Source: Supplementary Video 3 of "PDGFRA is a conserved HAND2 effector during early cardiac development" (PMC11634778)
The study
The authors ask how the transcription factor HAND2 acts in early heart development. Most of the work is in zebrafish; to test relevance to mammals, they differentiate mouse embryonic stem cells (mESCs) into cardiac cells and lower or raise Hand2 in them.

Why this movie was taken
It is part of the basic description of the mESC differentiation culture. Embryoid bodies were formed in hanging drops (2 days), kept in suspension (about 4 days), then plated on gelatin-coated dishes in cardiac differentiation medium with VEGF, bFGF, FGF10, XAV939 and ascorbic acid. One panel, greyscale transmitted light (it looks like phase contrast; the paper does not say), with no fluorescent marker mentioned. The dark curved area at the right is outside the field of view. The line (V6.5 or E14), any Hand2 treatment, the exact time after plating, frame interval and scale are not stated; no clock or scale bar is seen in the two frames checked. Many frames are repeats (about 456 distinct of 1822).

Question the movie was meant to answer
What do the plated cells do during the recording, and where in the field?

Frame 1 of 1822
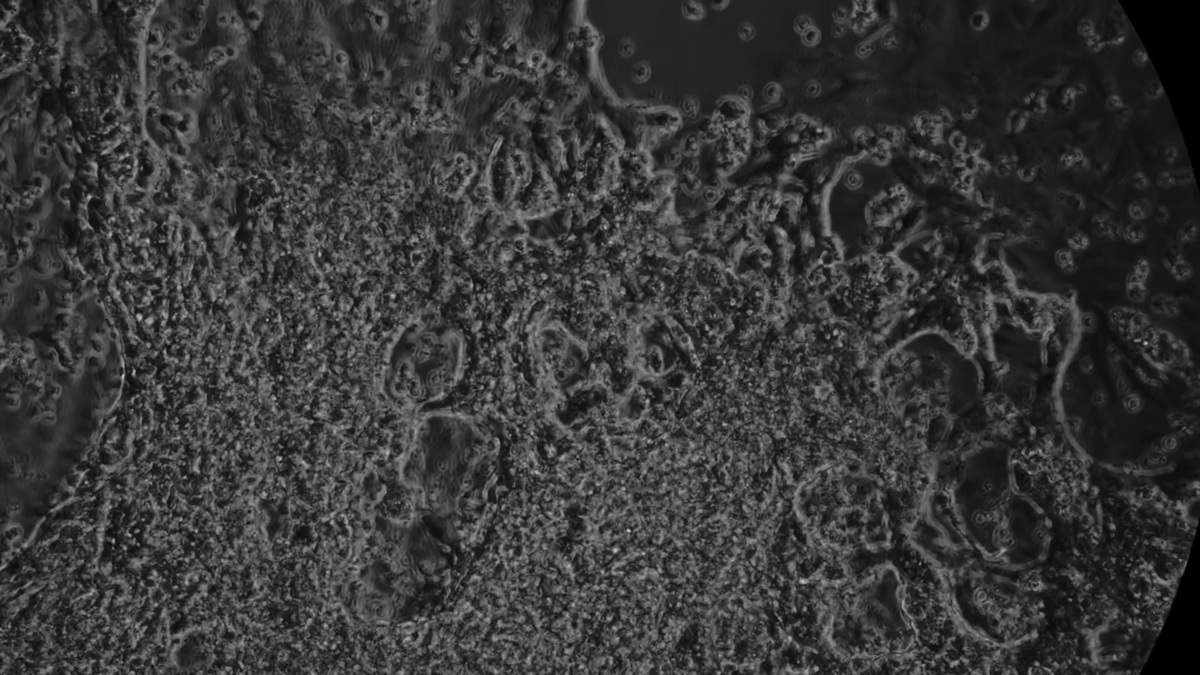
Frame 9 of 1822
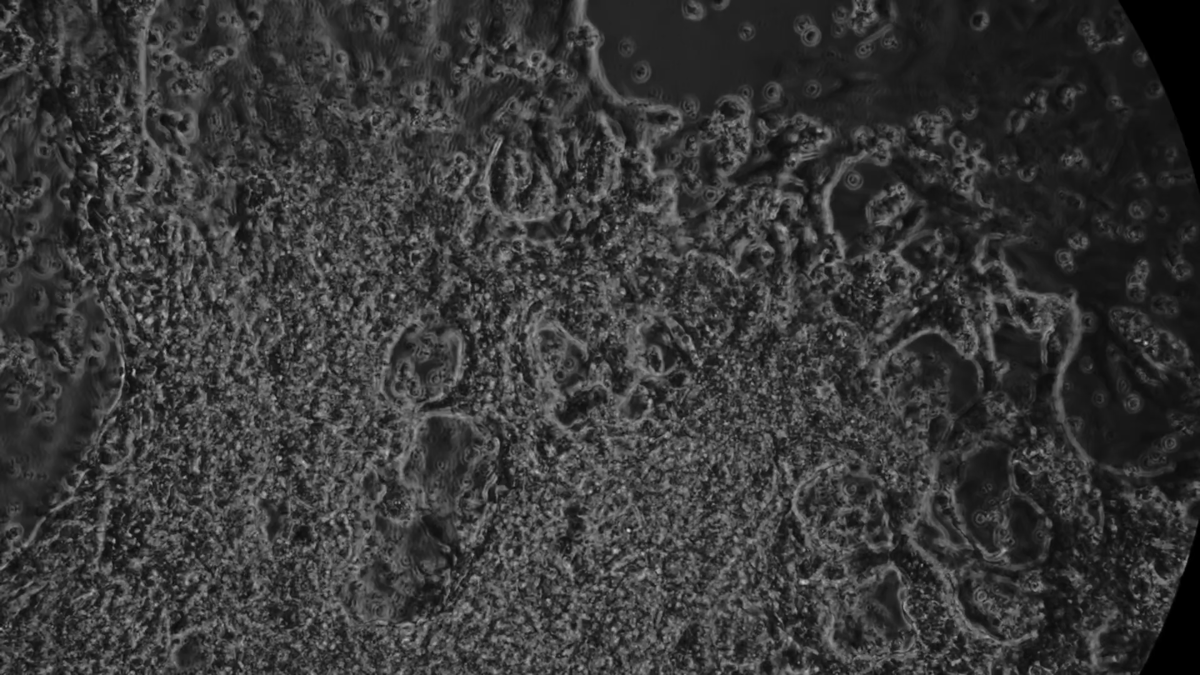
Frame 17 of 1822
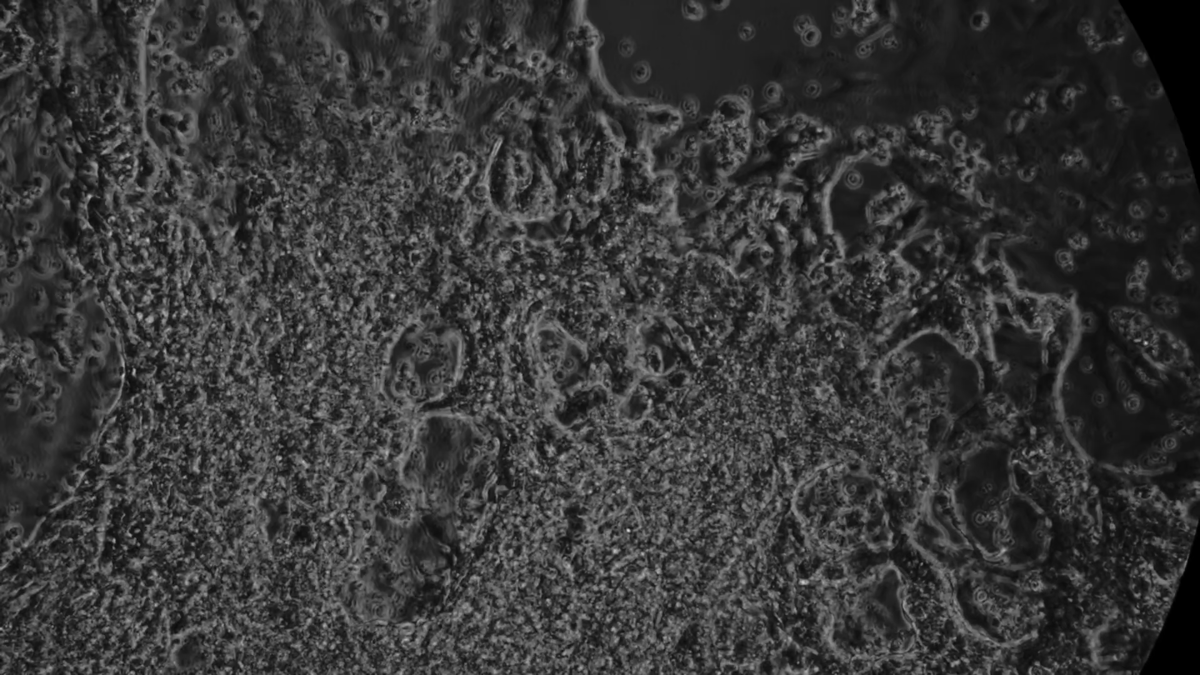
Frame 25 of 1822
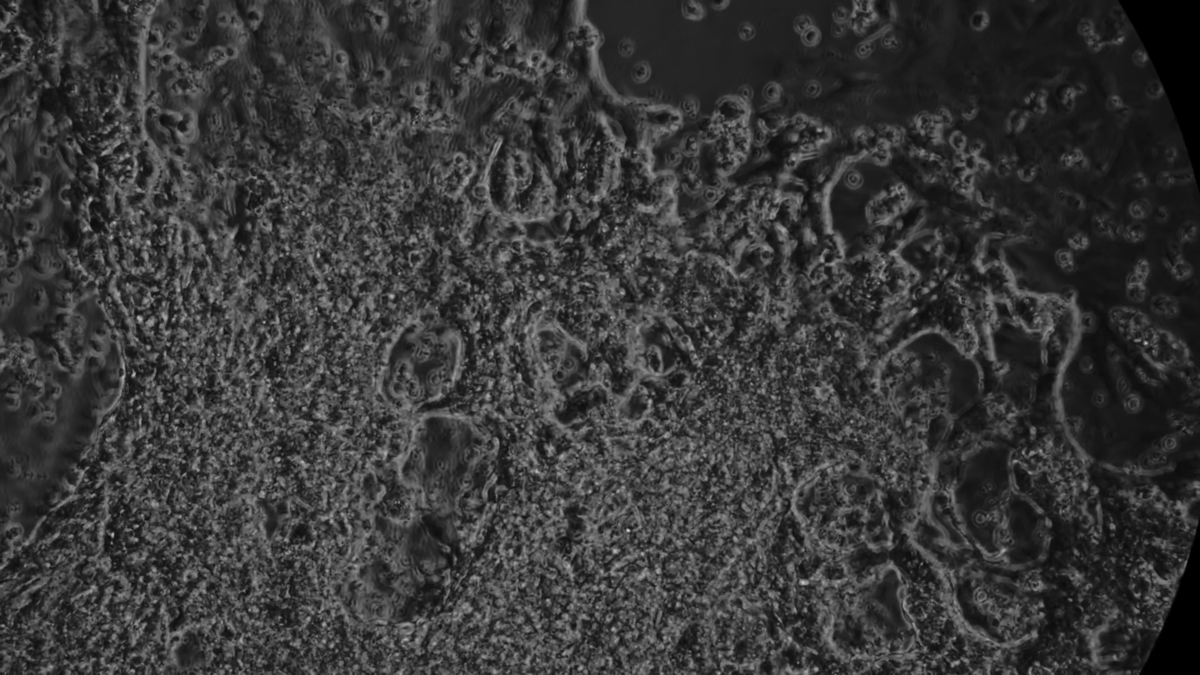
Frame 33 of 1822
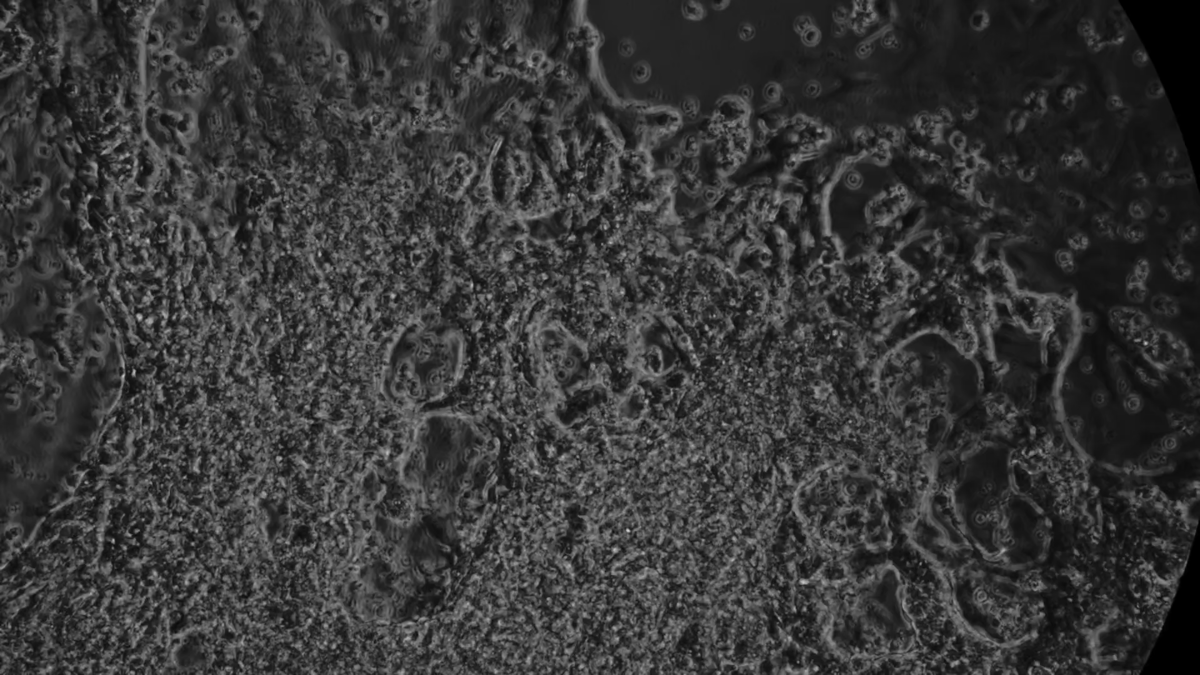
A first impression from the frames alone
The contraction wave occupies about two thirds of each cycle: slow conduction, or a re-entrant circuit instead of a pacemaker. Seen: the notes measure the far edge contracting about 22 frames after the leading sheet, in a cycle of 33 to 34 frames, in the same order for about 54 beats. Part of the tissue is almost always moving, with only a brief whole-field pause. Inference: coupled cardiac sheets usually activate across a field this small in a small fraction of a cycle. If beats come at ordinary mESC-cardiomyocyte rates, the spread is very slow, as expected for sparse gap junctions, low sodium current, node-like cells or a winding strand path. Alternatively, the wave could circulate around inexcitable cavities or leave the field and return, since a fixed order, fixed period and near-continuous activity also fit re-entry. The notes consider only a pacemaker or entry from outside. Time and scale are unknown, so no speed can be given.

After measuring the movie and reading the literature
Each heartbeat crosses this culture remarkably slowly
In this one dish of very young mouse heart cells, all 53 complete beats spread from the left sheet to the far right over about two thirds of the beat cycle, so slowly that the left side had relaxed before the right side contracted, and no circling wave could be seen.

Newly formed cardiac muscle beats in waves. The question was whether the slow wave here reflects slow spread from one place or a wave circling endlessly. Voltage, calcium, pacing, scale and real time were not recorded, so cause and speed remain untested. All counts come from one culture.

The observation is right. Motion folded on beat phase gives 54 beats with a period of 33.6 file frames. Without any fitted template, all 53 of 53 complete beats contract in the order left, centre, right, with the far-right patch last. It follows the origin by 22.2-22.5 frames, two thirds of the cycle. The pause is less clear-cut: it ranges from 2 to 12 frames with the threshold, and in 8 of 27 sampled beats the far right was still contracted when the next beat began.

Each patch shortens for only about 8 frames, and in 53 of 53 beats the left sheet had relaxed before the right sheets started. A mechanical delay over fast activation is therefore very unlikely. The wave is slow within each large sheet, 38-43 px/frame, so winding paths alone do not explain it.

A focal start fits best. Early in the beat the strongest contraction lay at one upper-left spot in 29 of 29 sampled beats, and in 19 of 27 slightly earlier. Among well-sampled rings, 0 of 811 showed circulating phase, while synthetic rotors gave 19-59 positives. Against this, 7 of 916 rings did wind, but only through half-cycle jumps across passive tissue, where the test is undefined. That gap showed no leftward shortening front. Beat-to-beat variation lies mostly in the silent interval (SD 0.49-0.53) rather than the visible transit (0.26-0.28). Far-right intervals tend to follow the preceding origin interval, but the difference from the next interval is not secure at 2 of 5 sites. A silent or off-field return path would escape all these tests, so re-entry keeps about 10% in all.

Absolute speed is unknown. Cell size and ordinary playback rates suggest about 1 mm/s (inference), against 35 mm/s in day-18 human monolayers and 49-99 mm/s in engineered mESC patches. Propagating waves in day 7-8 mouse ESC bodies are already reported. In the passages and figures opened, the source paper mentions only that cells beat.

Conclusion: a real, consistent slow wave, probably from a local pacemaker, and a new example of a known kind. The re-entry half gains no support and is not excluded.

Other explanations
1) Re-entry around a cavity visible in the field: about 3%. 0 of 811 rings with no jump above 8 frames wind; the same test on synthetic rotors gave 19, 25 and 59 positives of 757-807 rings, so sensitivity is modest. Against my reading: 7 of 916 rings did wind, all R=28 rings around the upper left-centre gap, with half-cycle jumps of 15-17 frames where winding is undefined.
2) Re-entry returning through mechanically silent tissue or outside the field: about 7%. The upper gap showed no leftward shortening front after frame 20: only 0.0015-0.0019 strain, all peaking together at frame 33.3 at five positions (0.0029 at frame 25.9 nearest the centre sheet), against 0.036-0.083 at and next to the origin. Silent conduction cannot be tested here.
3) Entry from outside the field or plane: about 7%. Top-edge tissue contracts later (onset 5.4) than the spot (1.5-2.7); out-of-plane entry is untestable.
4) Fast electrical activation with purely mechanical delay: about 2%; 53 of 53 beats speak against it, but voltage is untested.
5) Artefact: <1%; motion is phase-locked and cell-free areas lack it.

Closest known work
Nearest: PMC5059139 (opened, keyword passages). Day 7-8 mouse ESC embryoid bodies show large, 'fast propagating' calcium waves; early embryos (around 60 BPM) show lateral calcium waves. Same: cell type, age, propagating activity. Left as new: the measured transit fraction (about two thirds of a cycle), fixed order in 53 of 53 beats, and relaxation behind the wave, in one culture.
PMC5299411 (opened): mESC-CM patches with fibroblasts, 4.9-9.9 cm/s; pure mESC-CM patches form no functional syncytium. Older, engineered tissue.
PMC5339708 (opened): hESC-CM monolayers, about 35 mm/s at day 18, up to 120 mm/s at day 28. Same idea of slow immature conduction; other species and age.
PMC5747520 (opened): cites slow, near-uniform activation of the early heart tube; zebrafish.
PMC4452796 (opened): spontaneous re-entry in neonatal rat monolayers, stable 255 ms period, delays 0.15-0.66 s/cm. Its circulating pattern is not seen here.
PMC7031392 (opened): circulating waves in hiPSC tissue rings, closed loop by construction.

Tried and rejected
Whole-field displacement mixes pull with contraction, so areal strain was used. The winding test in a check had no positive control; a check added one and found 7 real hits, traced in a check to half-cycle jumps over unmapped tissue. Far-right site (145,73) of checks dropped as mostly passive; a check used shortening sites. A check's numeric gap test failed and was rerun in a check. Split-half origin timing SD of 0.007 frame shares pixels' correlated noise and frame-timing error, so it is not used as the true error. Cycle-length dependence of transit (r -0.43 to -0.47) not claimed: origin timing noise biases it. Scale from the circular field edge (radius 679 px) needs an assumed objective.

